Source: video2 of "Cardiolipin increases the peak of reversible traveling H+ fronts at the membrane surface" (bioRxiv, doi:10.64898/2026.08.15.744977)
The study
The authors build giant planar lipid membranes supported on glass, of phosphatidylcholine (PC) alone or PC with 20% cardiolipin (CL), a lipid of the inner mitochondrial membrane. They measure pH at the membrane surface and test how the lipids affect protons there. There are no cells.

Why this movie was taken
The caption says only "video2", so the exact experiment is inferred. It most probably belongs to the experiment in which the pH of the whole bath is changed: a small drop of concentrated HCl or, later, NaOH is added, the bath is gently mixed, and the membrane is filmed from above. The green signal is most probably fluorescein-DHPE, a pH probe grafted to the membrane, brighter at high pH and dimmer at low pH. Which drop was added and whether the membrane is PC or CL-PC are not stated; a membrane characterization film (bleaching or scratch recovery) cannot be fully excluded. Single panel, 256 by 256 pixels, 41 frames, some repeated; no clock or scale bar is visible in the frames supplied.

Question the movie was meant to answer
Does the probe's fluorescence change across the membrane during the film, and if so, where, when and in what spatial pattern?

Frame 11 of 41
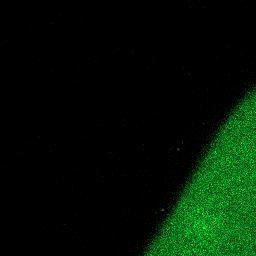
The system is a sheet of lipid two molecules thick, resting on glass under an aqueous bath. Its lipids, PC alone or PC with cardiolipin, hold their headgroups against water, and cardiolipin's phosphates add negative charge that can attract protons to the surface. The reporter is probably fluorescein-DHPE, a lipid whose dye sits at that surface. In other planar bilayers this dye dims as protons arrive and recovers as they leave (PMC9953355), so its emission follows local pH within the membrane plane. Adding acid or base to the bath would test how the surface responds, and whether it does so uniformly or as a travelling front.

The surface gave almost no signal through the first ten frames, and now a strongly lit zone enters from one corner behind a long, nearly straight border. Probe behind it is abundant and, if this is a pH response, largely deprotonated. Beyond the border a few faint specks keep emitting in fixed places, as they did before. The dark area could be bare glass, membrane whose probe is protonated and dim, or membrane not yet reached by the excitation light. In the companion film a lit sheet turns equally black behind a similar border and its fixed specks darken with it, so black here need not mean bare glass.

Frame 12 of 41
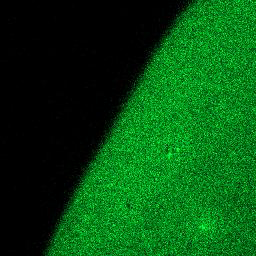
The probe-bright zone has advanced into the formerly dark area, its border crossing a little over a third of the field in one frame while staying nearly straight. A bright patch inside the zone and a speck once beyond the border hold their places, and the speck now lies inside the bright zone. That argues against a simple shift of the stage.

Three processes could produce this. A base front may be sweeping through the bath, deprotonating and brightening probe in membrane that was already there; the lipid sheet itself may be spreading over bare glass; or the edge of the excitation light may be uncovering a sheet that does not change. Signal reaches nearly its full level within a short distance behind the border, so fresh dye is not visibly thinning out; this fits a pH front, a moving light edge, or a spreading bilayer fed from a lipid reservoir. Unknown timing prevents a speed estimate; later reversible dimming would favour pH.

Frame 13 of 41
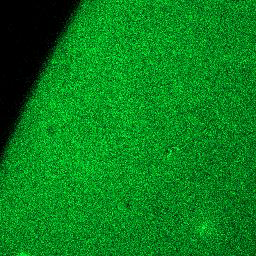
The probe-bright area keeps advancing by about a third of the field, a step similar to the last, and only a corner of dark surface remains. Two bright spots and a tiny dark spot stay where they were, so stage movement is now very unlikely. A new small bright deposit just appears at the field's edge.

The border bows slightly outward and keeps the same soft width, under a tenth of the field. That does not single out lipid spreading. A base front carried by flow can keep its width, and so can the out-of-focus edge of a light beam. In the paper's other films, a scratched membrane refills slowly along a ragged, streaky edge, whereas a lit sheet goes dark behind a smooth, steadily moving border much like this one. The comparison makes lipid spreading the less likely reading here. Membrane far behind the border has dimmed slightly since it lit up, which fits bleaching or a small return of protons.

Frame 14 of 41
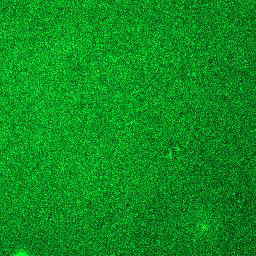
The probe-bright zone now fills the field: the last dark corner has lit up and no border or unlit gap remains. If this is a base front, all the probe in view is now largely deprotonated; if the lipid sheet were spreading, its edge would have moved out of view.

Membrane lit earlier is dimmer by about 2–3% than in the previous frame, so each area starts to fade as soon as it lights up. Bleaching of newly fluorescent probe or slight reprotonation would do this. The shallow gradient, strongest toward the area covered last, nearly matches the one in the companion film, whose border swept in a different direction. It is therefore mostly uneven illumination and does not favour one cause of the sweep.

The tiny dark spot and the bright marks keep their places. The deposit at the field's edge has entered a little farther, as a small rounded tip, probably lipid.

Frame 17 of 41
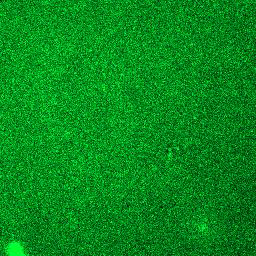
The membrane has settled into a continuous, probe-bright sheet: no new border or gap appears, and the fast advance gives way to a slow dimming of about 3% over three frames, slightly stronger in the membrane covered last. That could be photobleaching, probe thinning or modest reprotonation. No second front crosses, so an abrupt acid response is not seen.

The bright deposit at the field's edge creeps steadily inward while the smaller marks stay fixed. It is probably a lipid aggregate or vesicle, loosely attached, carried by the membrane or by bath flow. It covers only about 4% of the field over three frames, far less than the border did, and its path is tilted from the border's direction. It therefore cannot be riding freely on a sheet moving at the border's speed, and its motion is poor evidence that the sheet itself spread. The cause of the sweep remains unresolved.

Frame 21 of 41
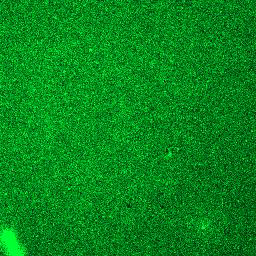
The membrane stays continuous and probe-bright, but its signal is still falling smoothly, by about 2% over four frames and more slowly than before. The decline is settling toward a plateau, as bleaching balanced by lipid exchange or a small return of protons might produce. No pH front crosses and the sheet does not retract, so whatever lit the membrane has not reversed.

The bright lipid body is what changes most. Its rounded tip advances steadily, by about 5% of the field over four frames, while its rear still reaches out of view, revealing a rod rather than the compact aggregate or vesicle I suggested. It is probably a thick lipid tubule or multilayered finger, either lengthening as lipid is added or sliding along its own axis; the hidden rear leaves both possible. In other hydrated lipid systems, such myelin-like fingers grow from reservoirs. This would fit a nearby reservoir, but does not show that it fed the sheet.

The small bright and dark marks stay fixed, so neither stage drift nor bulk sliding of everything on the surface explains the rod's advance.

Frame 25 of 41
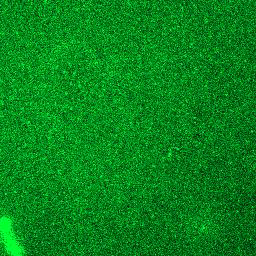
The membrane approaches a steady state: probe signal remains continuous with no new front or gap and the same shallow gradient, and its mean falls by only about 1.5% over four frames. That small decline is steady rather than flicker and is still slowing. It may be bleaching or a slight rise in surface protonation; one pH-sensitive signal cannot separate them.

The lipid rod keeps advancing, its tip moving about 5% of the field in four frames, similar to its earlier pace. Its width barely changes and it still leaves the field at almost the same place behind, so it moves roughly along its own length, either by growing or by sliding. A slight bend is now visible, which suits a flexible tubule or multilayered finger. Its signal far exceeds the sheet's, probably because stacked bilayers put more probe in the light path.

The small bright marks and the clearest dark spot stay fixed, so local growth or loose sliding is more likely than stage drift.

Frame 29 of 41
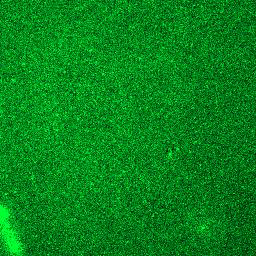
The membrane has now levelled off as a continuous, probe-bright sheet: no front crosses, no gap opens, and the slow decline comes to rest about 8% below the level just after the field lit up. The surface therefore shows no further shift in protonation, and whatever lit the membrane has held without reversing. The plateau also argues against unlimited bleaching; lipid exchange with dye outside the view, or a small pH adjustment that has finished, could explain it.

The lipid rod keeps moving along its own axis, with little change in width, and its leading tip has now reached the field's edge and is passing out of view. Its rear looks slightly narrower and more rounded where it meets the other edge, so its back end may be about to enter. If so, the rod is a short, loose lipid body moving over the sheet, and growth from a reservoir at its rear would become less likely; this is still tentative.

The fixed bright mark has a dark spot beside it in most frames. The same pair lies at the same place in the companion film, so it is a lasting mark on the glass, membrane or optics and not something this sweep created.

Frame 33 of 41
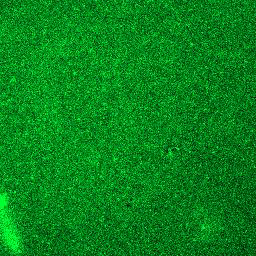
The membrane holds its steady state: probe signal remains continuous with the same shallow gradient, its mean is now flat, and no front appears. No shift in surface protonation is therefore detectable.

The lipid rod's rear end has now come into view. It is rounded and sits just inside the edge by which the rod entered, moving inward by only about 1% of the field in four frames. The leading end keeps advancing along the other edge, by about 4% of the field. Because the front outruns the rear, the rod is lengthening as well as sliding. It is therefore not being extended by lipid visibly added at its rear. It is probably being drawn out by flow or by a pull on its front, with its rear dragging on the sheet; supply at the hidden front remains possible. Its shaft also begins to dim relative to its leading end, as a thinning body would.

The paired bright and dark mark and a second dark spot stay in place.

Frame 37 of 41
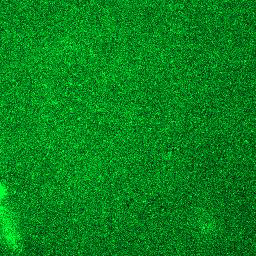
The membrane holds its steady state: probe signal stays continuous with the same shallow gradient, no front crosses, and any change in surface protonation remains below the frame-to-frame flicker.

The lipid rod is still the only part clearly changing. Its leading end keeps advancing along the field's edge by about 4% of the field over four frames, while its rear creeps inward by only 1–2%. The rod is therefore still growing longer between a moving front and a lagging rear.

The rod also becomes less uniform. Its leading end is a compact, very bright knob, set apart from the dimmer, softer shaft by a narrow waist. The knob may be a swelling in which lipid has gathered, since membrane tubules in other systems can bead under tension. It could equally be a fold, or look separate because the bending rod lies partly out of view between knob and shaft. The shaft's dimming might mean thinning or lifting out of focus, so I would not call this beading yet.

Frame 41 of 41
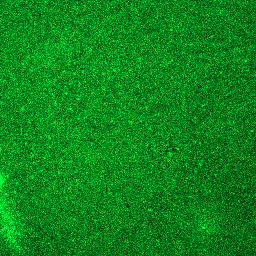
The membrane ends the film at steady state: probe signal stays continuous with the same shallow gradient, and no front or sustained change in surface protonation rises above the flicker. The paired bright and dark mark keeps its place.

The lipid rod is still deforming. Its rear creeps inward by only 1–2% of the field while its leading knob moves on along the field's edge by about 4% in four frames, so the visible rod is longer still. Its shaft is dimmer and more diffuse while the sheet around it is not, so a general pH shift or bleaching is unlikely. The rod is probably being stretched thin between an advancing front and a dragging rear, or lifting out of focus. The waist behind the knob has become dimmer, but less of the knob shows, so beading cannot be told from a bend whose middle lies out of view.

Overall, the one large change was the early sweep that lit the field. The film alone cannot decide its cause, but fixed marks that neither move nor deform do not require the sheet to have spread.

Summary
The system is a two-molecule-thick lipid sheet on glass, probably carrying fluorescein-DHPE, whose emission rises as the dye loses a proton. No clock is shown, so times are frame numbers.

The field is almost black for frames 1–10. At frame 11 a probe-bright zone enters behind a smooth, nearly straight border, which sweeps on by a little over a third of the field per frame; by frame 14 signal fills the view. The membrane then stays continuous. Its signal falls by about 8%, quickly at first, and is flat from about frame 28 to 41, with no reversal.

A bright lipid rod enters from frame 13. Its leading end advances about 1% of the field per frame throughout. Its rear comes into view at about frames 30–31 and moves less than half as fast, so the rod lengthens while its shaft dims.

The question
Partly answered. Probe signal does change: it switches from almost none to strong as a directional front crosses the field (frames 11–14), rather than rising everywhere together. Each area then fades slightly from the time it lit up and reaches a plateau. The shallow gradient nearly matches that of the companion film, so it is mostly uneven illumination.

The cause is not shown. I lean toward a front passing over membrane that was already there, most simply base deprotonating the probe. In the companion film a lit sheet goes black behind a similar border moving about half as far per frame, its fixed specks darkening in place. Most specks in this film lie at those same positions, as if the same field had gone dark and been lit again, though marks fixed in the optics could contribute. A scratched membrane in another film refills slowly along a ragged edge, unlike this border. A moving edge of the excitation light could also give both smooth sweeps and is not excluded; spreading lipid is less likely but possible. Without the drop's identity or a PC–CL comparison, the film says nothing about cardiolipin.

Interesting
1. The border advances in similar steps and keeps a soft width under a tenth of the field (frames 11–13), about the same as in the slower companion film. A flow-carried pH front or a moving light edge would fit. Confidence in the steady advance is high, in its cause low. Test: add a pH-insensitive lipid dye; a pH front would change only fluorescein, whereas spreading or a light edge would move both, and a transmitted-light channel would separate those two.

2. The rod lengthens and dims while the surrounding sheet holds steady (frames 31–41). A lipid tubule or multilayered finger may be stretching between an advancing front and a dragging rear; lifting out of focus is an alternative. Confidence in the lengthening is fairly high, in the mechanism low. Test: take z-stacks, measure total rod signal, and bleach a band to see whether lipid flows in.

3. The signal falls about 8% after lighting up and then stops falling (frames 14–28). Bleaching balanced by lipid exchange or a small return of protons could do this; the companion film's lit sheet shows no such decline before it darkens. Confidence in the decline is high, in its cause low. Test: repeat with lower excitation; bleaching would shrink, a pH relaxation would not.

